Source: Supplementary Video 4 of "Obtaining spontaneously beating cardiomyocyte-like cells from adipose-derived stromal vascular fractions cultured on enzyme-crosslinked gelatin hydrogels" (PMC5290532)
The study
The authors isolate stromal vascular fraction cells from rat adipose tissue, culture them on gelatin hydrogels crosslinked with microbial transglutaminase or on plain culture plastic, and test whether they take on cardiac features, using morphology, immunostaining, RT-PCR, calcium imaging and drug responses.

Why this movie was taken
It is the comparison recording of native cardiomyocytes (presumably rat; the species and age are not stated for these cells), not of the adipose-derived cells. Native cardiomyocytes were isolated by a published protocol; those for staining were grown 7-10 days on gelatin-coated coverslips, and this culture was probably similar. Single panel, transmitted light on an inverted microscope with a video camera; no fluorescent marker, and no drug treatment is mentioned. No clock or scale bar is visible; frame rate and scale are not stated for this movie. Many frames in the file are repeats.

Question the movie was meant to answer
What movement or shape change, if any, do native cardiomyocytes show over the recording, in which cells, and with what timing between cells?

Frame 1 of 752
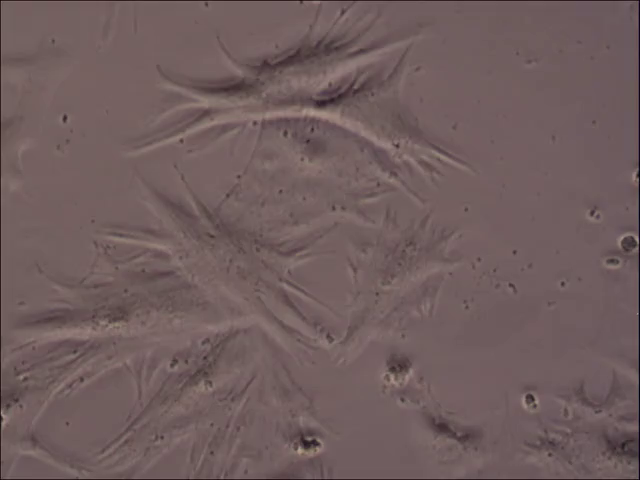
Cardiomyocytes isolated from heart have settled here as a sparse, patchy network, and the movie asks whether they move on their own and, if so, which cells move together. In cultured cardiomyocytes generally, a spontaneous action potential opens L-type calcium channels. The entering calcium triggers further release from the sarcoplasmic reticulum, myosin pulls on actin within the sarcomeres, and the cell relaxes as SERCA and sodium-calcium exchange clear the calcium. Gap junctions can pass the excitation to touching neighbours, so timing between cells would report on coupling.

In this frame the cells are well spread and firmly anchored. The upper cell draws out into tapering points, and its smooth, inward-curving edge between them suggests cortical actin under tension between adhesions. Below it lies a much thinner, flatter cell or lamella, crossed by a fine beaded strand that is probably a retraction fibre or thin process. Toward the lower left, elongated cells overlap and bear long parallel ridges, probably actin bundles, and their tips meet the spiky cell to their right, a possible route for coupling. Without a marker, contrast reflects thickness and refractive index; I cannot see striations, so some cells may be cardiac fibroblasts. Rounded bodies nearby are probably dead or unattached cells. One frame cannot show whether any cell is contracted or resting.

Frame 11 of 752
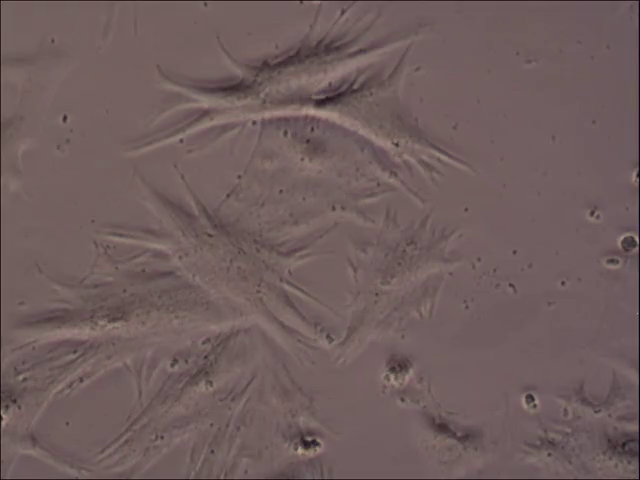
Between frames 9 and 11 the cells probably relax from a contraction that was already under way at frame 1. Several cells hold one posture through frame 9 and then let go together. The upper cell's arched edge moves back away from the thin sheet below it, its left body slides back toward the left tips, and the two halves of the elongated cell at lower left move apart. The diagonal cell's ends also spread outward. Movement apart is what sarcomeres do as calcium is cleared and cross-bridges release; a new contraction would draw these parts together.

The pointed tips barely move, so the adhesions hold while the cell bodies lengthen between them. The upper cell and the lower-left cells let go within the same update of the picture, which fits shared excitation, although one release cannot exclude coincidence. The granules of the thin sheet show no such movement. The opening frames are soft, so part of the sharper texture at frame 11 is picture quality, but the opposed displacements are not explained by sharpening. Fibroblast crawling would normally be too slow for such a shift if this is near real-time video.

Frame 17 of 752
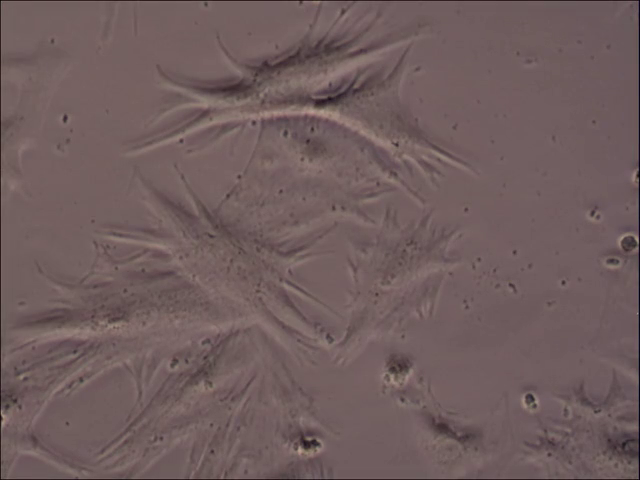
The cells finish relaxing and settle into a pause. By frame 15 the upper cell's arched edge has reached the position it still holds at frame 17, and the lower-left and diagonal cells no longer show the drawn-in posture of the first frames. No cell starts a new contraction in this interval.

This looks like diastole, with cytosolic calcium probably low and few cross-bridges active, while steady cortical tension keeps the arch curved between its adhesions. The tips have held their places throughout, so the cells have returned to length without slipping.

In the thin sheet under the arch, the pale relief around a darker, thicker patch (possibly the nuclear region) softens slightly, but nearby granules and the beaded strand keep their spacing. Texture in the whole picture is still sharpening here, so I would not call that relaxation of the sheet. One release followed by rest does not yet show a rhythm, and the order in which the cells let go is finer than the picture updates can resolve.

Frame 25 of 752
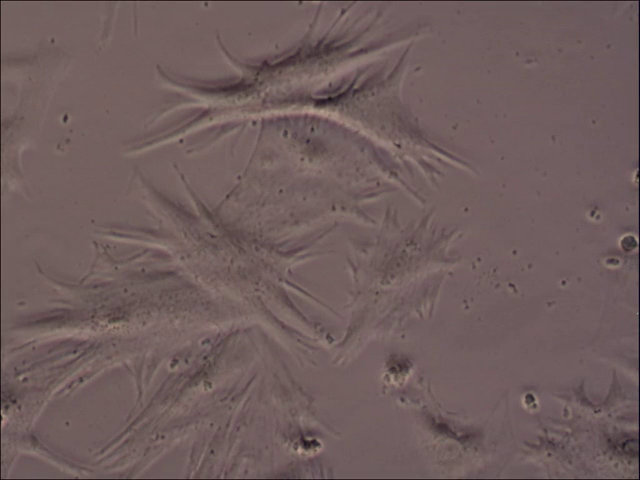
The upper cell and the elongated lower-left cell stay at rest: the arched edge and the two halves of the lower-left cell make no contraction, and the granules and beaded strand of the thin sheet keep their spacing. The pause that followed the opening relaxation continues.

The diagonal cell does change. By frame 25 its two halves have moved slightly toward each other while its pointed ends stay put, and the relief over its centre deepens, as a weak contraction against fixed adhesions would look. The right arm of the upper cell shifts a little in the same frames, but the upper cell's body and the lower-left cell do not join in.

The diagonal cell could be making a small contraction of its own, or a local part of it could be settling after the last one. I hold this loosely, because the compressed picture refreshes its fine texture shortly before, and some of the offset may come from that. There is no shared stroke here, so it adds nothing on coupling.

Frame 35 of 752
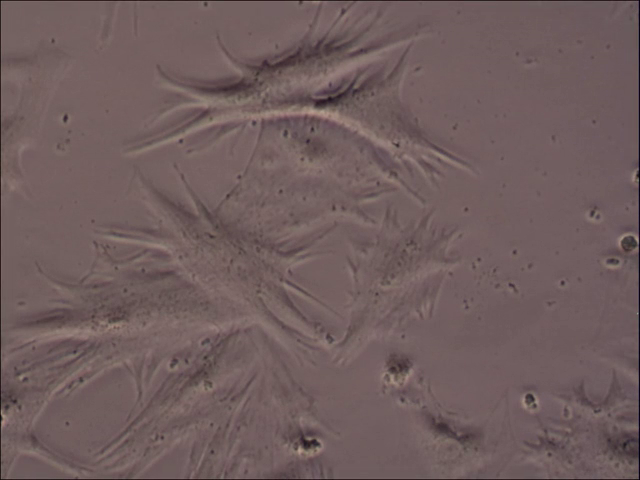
The cells remain in their pause for most of this interval. The small inward shift of the diagonal cell seen at frame 25 has gone by frames 31-33, so it was reversible, and the elongated lower-left cell and the thin sheet keep their resting positions.

In the last few frames, 33-35, the upper cell's arched edge begins to move toward the thin sheet, by less than half of what it had moved back at the start. This may be the first sign of a new contraction: extra tension along an edge fixed at both ends would flatten its arc. The tips do not follow, so the ends stay anchored.

If so, the rest since about frame 15 is diastole in a beating cell, with cytosolic calcium low and few cross-bridges active until the next action potential. The lower-left cells show no clear start yet, but a difference of a few frames is within the spacing of the picture updates, so I would not read it as a delay between cells. Because many frames are repeats and the frame rate is unknown, the pause cannot be turned into seconds.

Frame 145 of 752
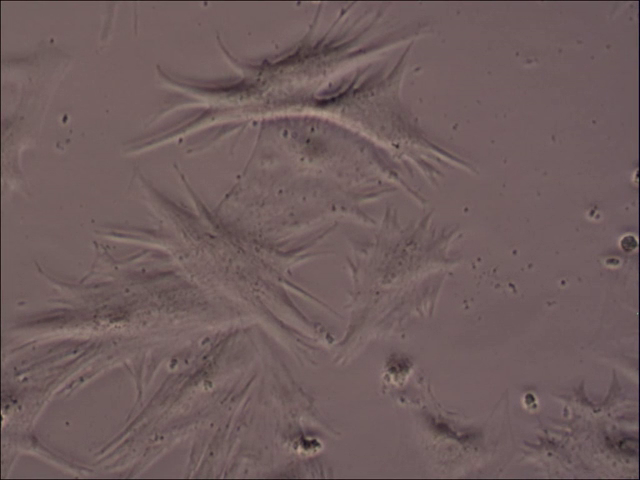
Several cells now beat together and repeatedly. The upper cell contracts at about frames 37-41, 71-77, 107-109 and 143-145, some 34-36 frames apart, and frame 145 is itself caught in a stroke. Each time, the left and right parts of its body draw toward each other by roughly 1% of their separation, and its arched edge moves toward the thin sheet, as an arc flattens when tension along it rises between fixed ends. The tips hardly move, so the contraction is nearly isometric.

The elongated cell at lower left shortens in the same strokes, its two halves moving in opposite directions toward its middle. The diagonal cell's lower half draws inward and the spiky neighbour's lower part is displaced too. Opposed movement within a cell points to its own sarcomeres, and cannot come from drift of the field.

Onset and release coincide within about one picture update, roughly four frames, which fits electrical coupling, probably through gap junctions; mechanical pull between touching cells could add to it. Granules and background around the cells stay still, so the thin sheet is not visibly contracting. Each stroke is fully reversed before the next.

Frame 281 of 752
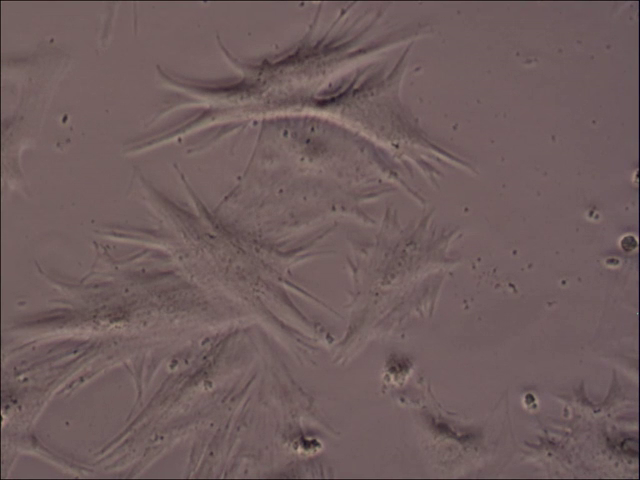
The cells keep beating together at an unchanged pace. After relaxing from the stroke at frame 145 they contract again at about frames 175-177, 207-215, 243-251 and 277-283, so frame 281 is another stroke and not a resting view. The upper cell's body again draws together, with its arched edge displaced toward the thin sheet, and the two halves of the lower-left cell converge.

Frames 145 and 281 look alike because both fall near the same phase of a beat. The cells reach nearly the same shortened posture each time, which suggests that calcium release and the resistance of the adhesions are much the same from beat to beat.

The strokes differ mainly in how long they appear held, from about 4 to 10 frames, but with the picture renewed only every few frames such differences may not be real. In each stroke the lower-left cells and the upper cell start together within one picture update and usually let go together as well. The thin sheet's granules keep their places although the arched edge moves right beside them, so it is neither shortening nor visibly pulled along.

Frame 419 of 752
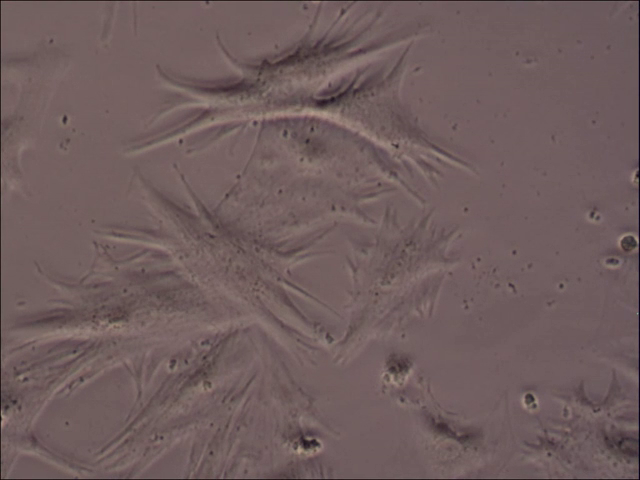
The cells continue their shared rhythm, with strokes at about frames 313-323, 349-353 and 383-389, and another one beginning at 419, the present frame. The upper cell's arched edge is again displaced toward the thin sheet and its body is drawn together, and the lower-left cells contract with it, although the left half of the elongated cell moves less in this beat than in most.

Frame 393 lies just after a stroke has been released and frame 415 just before the next, when the edge has only begun to shift. A pacemaker, in one of these cells or in a coupled cell outside the view, probably sets this pace, with each action potential reaching all of them within a few frames. Which cell leads cannot be told.

After each beat the arch and cell bodies return to about the same place, so nothing detaches or remodels. A few loose particles shift slightly on their own, probably by Brownian motion or fluid drift, while the granules of the thin sheet and the beaded strand stay close to fixed. The sheet therefore looks non-contractile, even beside a beating cell.

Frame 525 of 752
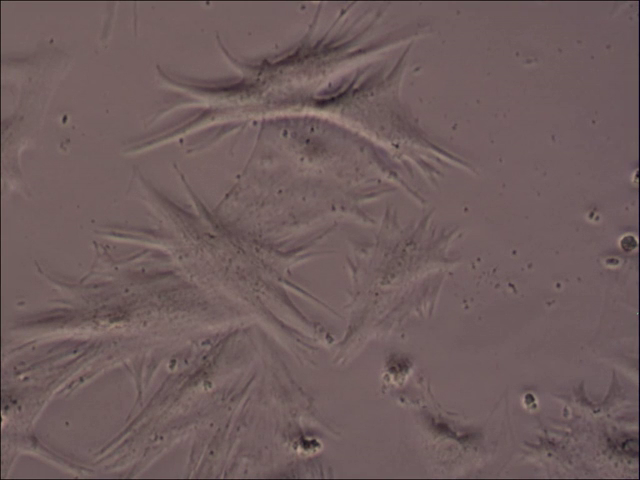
The cells beat on together: they relax from the stroke at 419-421, contract at about frames 451-457 and 487-489, and are contracting again at 519-527, so frame 525 is within a stroke. The pace, about 35 frames per beat, has not changed, and the contraction still draws the body of the upper cell together while its outermost tips hardly move.

Short ridges run from the upper cell's arched edge into the thin sheet, roughly perpendicular to the edge. They are probably folds or adhesion fibres under steady actomyosin tension. With each stroke the arched edge shifts toward the sheet, yet the granules just beneath it stay in place. The ridges therefore transmit little visible displacement, either because the edge slackens them as it approaches or because the sheet is firmly stuck to the dish.

The lower-left, diagonal and spiky cells also contract or are displaced in these strokes. The thin sheet lies between the upper cell and the cells below it, so it could carry current from one to the other, but other contacts could do so too and the movie does not show which.

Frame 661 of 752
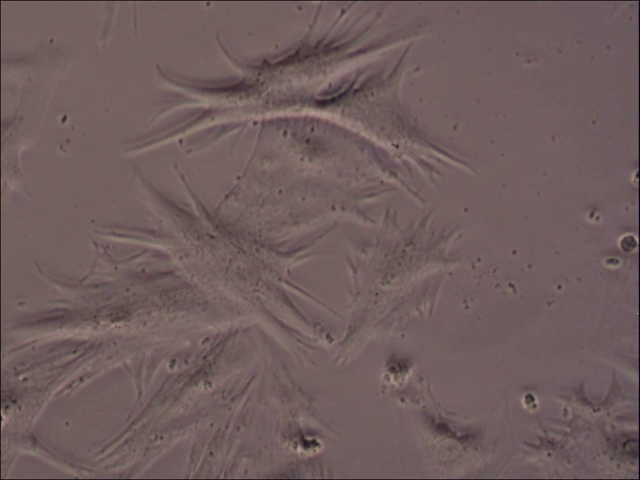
The cells remain in step, contracting at about frames 555-559, 589-595 and 625-631 and starting another stroke at 661, the present frame. At 661 the upper cell's arched edge has just moved toward the thin sheet and the lower-left cell's halves have converged, so this frame shows contraction, not relaxation. By 635 the previous stroke is nearly over, and around 645-655 the cell is at rest.

The spacing stays at about 34-36 frames. Each stroke lasts only a small part of the cycle, so the cells spend most of their time relaxed. In cultured cardiomyocytes generally, that quiet period is when calcium has been pumped back into the sarcoplasmic reticulum and the pacemaking membrane drifts toward threshold; here it is inferred, since neither calcium nor voltage was recorded.

The upper cell and the lower-left cells start together within one picture update. The spiky cell's movement is weaker and varies more, so it may be partly pulled by its neighbours. The sheet's granules do not join in; it may be a fibroblast. With frames repeated and the frame rate unknown, I cannot give a beat rate.

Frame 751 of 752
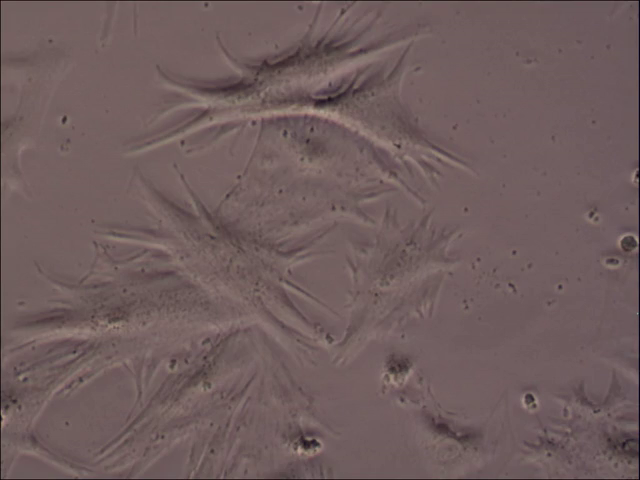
The cells end the recording still beating in a shared rhythm. They release the stroke of 661-665 by 667, contract again at about 695 and 731-733, and by frame 751 the upper and lower-left cells are back at rest. Compared with frame 661, the upper cell's arched edge has withdrawn from the thin sheet and the halves of the lower-left cell have moved apart, which is the relaxed half of the cycle and not a lasting change.

The rhythm has neither slowed nor weakened over the recording, so supply of calcium and energy for contraction seems steady on this timescale. The tips and adhesions have held through every beat.

At the very end the diagonal cell's halves and the upper cell's right arm shift slightly, about midway between beats, while the other cells rest. That small movement may be a local contraction or settling, but the compressed picture also refreshes at about this moment. Overall, the movie shows repeated contraction in the upper, lower-left and diagonal cells, in step within a few frames, with the thin sheet between them still.

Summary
Several cardiomyocytes here beat spontaneously and together, held almost isometrically by their adhesions. The upper cell contracts 21 times between frames 37 and 733, every 34.7 frames on average (32-36), and the opening frames 1-9 are most likely the end of an earlier beat. Each stroke lasts about 2-10 frames and is fully reversed, so the cells are relaxed for most of the cycle. In a stroke the left and right parts of the upper cell's body approach each other by about 1%, and its arched edge flattens toward the thin sheet. The elongated lower-left cell shortens by a similar fraction as its two halves converge. In cultured cardiomyocytes generally, each beat is an action potential, calcium release, sarcomere shortening and calcium clearance. Here that sequence is inferred, because calcium was not imaged.

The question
Largely answered. The upper cell, the lower-left cells and the diagonal cell contract repeatedly and reversibly, and the spiky neighbour is displaced with them, more weakly and variably. The strokes of the upper and lower-left cells start in the same picture update, so they are in step to within about four frames of a 35-frame cycle; no leading cell can be named. Frames 145, 281, 419, 525 and 661 all fall in strokes, which is why they look alike, and frame 751 is at rest. Stroke onsets lie close to a periodic refresh of the compressed picture, which limits how finely their timing can be trusted. But the refreshes midway between beats bring no stroke in the upper or lower-left cells, and the inward movement is opposed at the two ends of a cell, so refresh alone does not explain it. Shared timing fits electrical coupling but does not prove it, since cells could also pull on one another. No rate in seconds is possible.

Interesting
First, the cells move their bodies but hardly their tips, so much of their force may go into the adhesions. I am fairly sure of the movement, less of the force. Traction force microscopy on soft and stiff gels would test this, with softer gels expected to allow more shortening.

Second, the thin sheet between the upper cell and the cells below stays still, even just beneath the moving arched edge, while the cells on both sides beat in step. It may be a fibroblast. In other cultures, fibroblasts couple electrically to cardiomyocytes and can relay activation between separate strands of neonatal rat cardiomyocytes over up to 300 µm (PMC10538996). Its stillness is secure; its identity and any relay role are guesses. Staining for cardiac troponin T, vimentin and connexin 43, with calcium or voltage imaging and removal of the sheet by laser, would test it.

Third, the diagonal cell also makes a smaller inward shift about midway between shared beats, together with the right arm of the upper cell. It could be a local second contraction or slow settling, but it falls near a picture refresh, so I have low confidence. By contrast, the upper cell's strokes are nearly equal in strength, with no clear strong-weak alternation. High-speed uncompressed video with simultaneous calcium imaging would separate these.

